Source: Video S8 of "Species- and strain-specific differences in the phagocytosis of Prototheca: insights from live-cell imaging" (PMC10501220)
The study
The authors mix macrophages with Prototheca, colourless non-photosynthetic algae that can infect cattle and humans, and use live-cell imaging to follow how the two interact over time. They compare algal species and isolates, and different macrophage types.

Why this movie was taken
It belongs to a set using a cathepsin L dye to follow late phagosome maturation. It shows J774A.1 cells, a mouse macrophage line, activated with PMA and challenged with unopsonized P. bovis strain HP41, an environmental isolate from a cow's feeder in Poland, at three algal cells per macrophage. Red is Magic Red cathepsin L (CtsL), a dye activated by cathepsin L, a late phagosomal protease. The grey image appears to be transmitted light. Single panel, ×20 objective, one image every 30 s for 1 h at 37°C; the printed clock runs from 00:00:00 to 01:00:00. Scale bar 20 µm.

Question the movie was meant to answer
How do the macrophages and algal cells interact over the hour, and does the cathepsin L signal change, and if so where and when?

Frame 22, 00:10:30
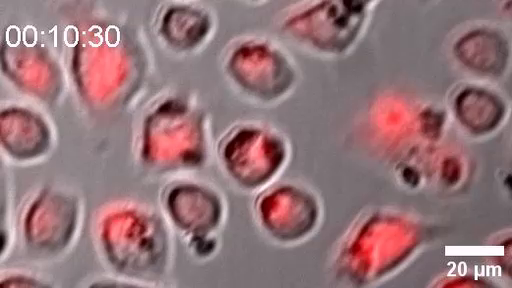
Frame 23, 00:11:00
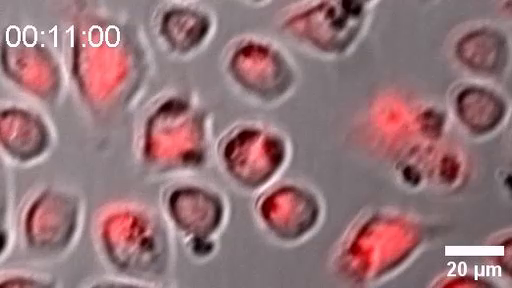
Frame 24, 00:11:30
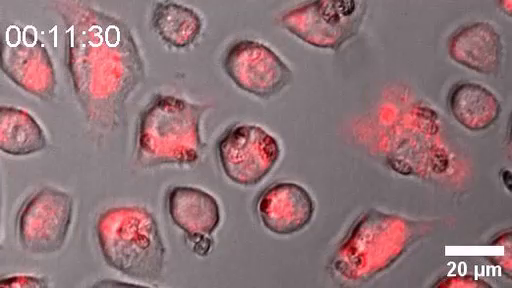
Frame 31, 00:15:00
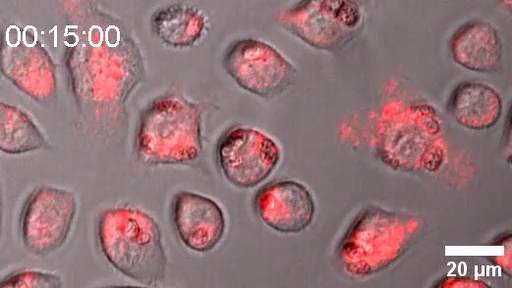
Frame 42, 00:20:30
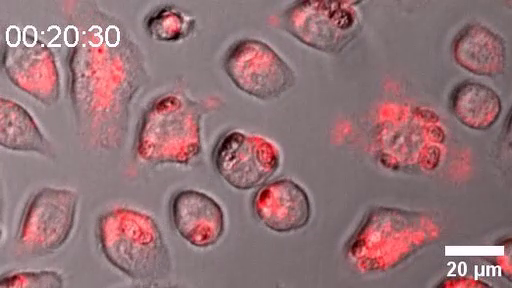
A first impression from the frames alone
Fast collapse of a macrophage just after its cathepsin L signal concentrates on its single alga. Seen: when focus returns at frame 24, cathepsin L lies mainly at the alga and the rest of the cell is nearly dark. By frames 28-31 the margin is rough and spiky. Bright refractile contents appear by about frame 35, the cell contracts between frames 38 and 40, and by frames 45-47 it has separated into a pale sphere and a cathepsin L-rich remnant. Known: published P. zopfii genotype II-induced apoptosis in J774 cells takes hours, so about 12 minutes from uptake to collapse is unexpectedly quick. Inference: this could be a rapid lytic or apoptotic response, cargo-induced membrane stress, or death of a cell already sick at the start. One event cannot separate these.

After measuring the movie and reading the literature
One macrophage collapses soon after eating an alga
In one movie, 1 of 10 macrophages that had eaten algae shrank and split in two about 13 minutes after taking in a single alga, while none of 6 neighbours without algae did, which is too few cells, with no death stain or alga-free movie, to say that the alga caused it.

First, what is missing. The claim that the alga killed this cell needs a death stain and alga-free and bead-fed movies; none exists here. By eye, 1 of 10 alga-bearing macrophages collapsed and 0 of 6 without visible algae did. That does not separate the groups.

The event itself is real. One macrophage catches a single alga at 0:30-1:00 and has it inside its outline by 6:00-6:30. Focus is then lost. When it returns at 11:30, the alga carries a compact cathepsin L signal that brightens while the field stays flat. The contents turn refractile from about 17 min; the cell contracts at 19:00, blebs, and by 23:30 is a pale sphere of about 11 um beside a 7.5 um fragment holding the red alga. Focus and position are stable throughout the split. Neither piece respreads. Their movement drops, but only to the level of quiet live cells, so death is inferred from shape.

Two parts of the first reading change. The cathepsin L concentration cannot be dated, because it happened out of focus, and it is ordinary: similar halos form in surviving neighbours, and the paper gives 10-11 min as usual in these cells. Roughness does not begin at frames 28-31; protrusions show earlier.

Was the cell already failing? It was the dimmest of 14 boxed cells, and nine other alga-bearing cells did not collapse. But a margin test found it no rougher at frames 4-6 than the one neighbour that could be measured, and dimness may only be poor dye loading. I hold prior compromise at about 45% and alga-triggered death at about 30%.

Five other movies show no second shrink-and-split. One cell in S1, with two algae, collapses about 35 min after uptake but balloons and loses its algal halo within one frame, a different look. My scan missed that cell, so I claim no rate.

The source passages, Figs 1 and 3, and the legends of S1 and S2 carry no macrophage death readout; S1 and S2 rendered only partly. The nearest paper opened, PMC6971270, reports apoptosis of J774 cells by this alga, with more at 12 and 24 h, from population assays. Splitting into bodies is standard in apoptosis. What is left is one unstained, timed example. A short interval need not mean a fast trigger, since the final phase of apoptosis takes minutes (established knowledge) and could have been under way before the alga came (inference).

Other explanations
Alga-triggered death, apoptotic or lytic: about 30%. For: order of events; a second alga-bearing cell collapses in S1. Against: 1 of 10 with algae versus 0 of 6 without does not separate the groups; S1 differs in shape and delay; no control.
Phagolysosomal leak as the trigger (within the 30%): about 5%. Against: red stays compact and brightens up to collapse, no spread to the cell body. A small leak or retained dye product is not excluded.
Light, dye or PMA stress: about 15%. For: focus and position jump beforehand. Against: 15 other cells in the same field show no collapse.
Division or non-lytic expulsion: about 5%. For: two bodies; linear streaks in the cell at frames 1-2 and 14-19; the pieces still change slightly. Against: unequal bodies, blebs, no respreading, alga leaves within a larger red fragment.
Imaging artefact: under 2%. Shifts are at most 0.4 px at frames 38-48 and no frame repeats. Remaining few percent: unknown.

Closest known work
PMC6971270 (opened at passages), nearest: P. zopfii genotype II (now P. bovis) with J774 macrophages; TUNEL-positive death, more at 12 and 24 h, with Bax, caspase-9 and -3 up. Same: algal species, cell line, apoptosis-like death. Different: population readout over hours, no timing in single cells after uptake. Left as new: one unstained example with its timing.
PMC6288192 (opened at passages): apoptotic disassembly as blebbing, protrusions and detached bodies, seen by DIC time-lapse over 4 h after induction. Same: blebbing and separation into bodies. Different: T cells, THP-1 and A431, chemical or UV trigger, no cargo.
PMC12153285 (opened at keyword passages): same group's 1 h imaging of Prototheca; those passages give uptake and migration, no macrophage death.
PMC4888881 and PMC5682879 (abstracts only): single-cell pyroptosis imaging in macrophages.

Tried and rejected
Splice or repeat: smallest frame difference 5.4. Drift: at most 0.4 px during the split. Dye leak before collapse: no spread seen. Algal load as cause: not supported. Early rough margin as proof of prior illness: the segmentation test came out against it, with one usable comparison cell; the other neighbours merged or failed to segment. Quiescence as proof of death: overlaps live cells. Alga-free collapse in S7: the refractile cell changed shape and persisted, so not a collapse. Spiky alga-free iBMDMs in S10 persisted: rough or refractile looks alone are not diagnostic. Automated scan: first run out of memory; rerun ranks moving algae with deaths and missed the S1 case, so no rate is claimed.

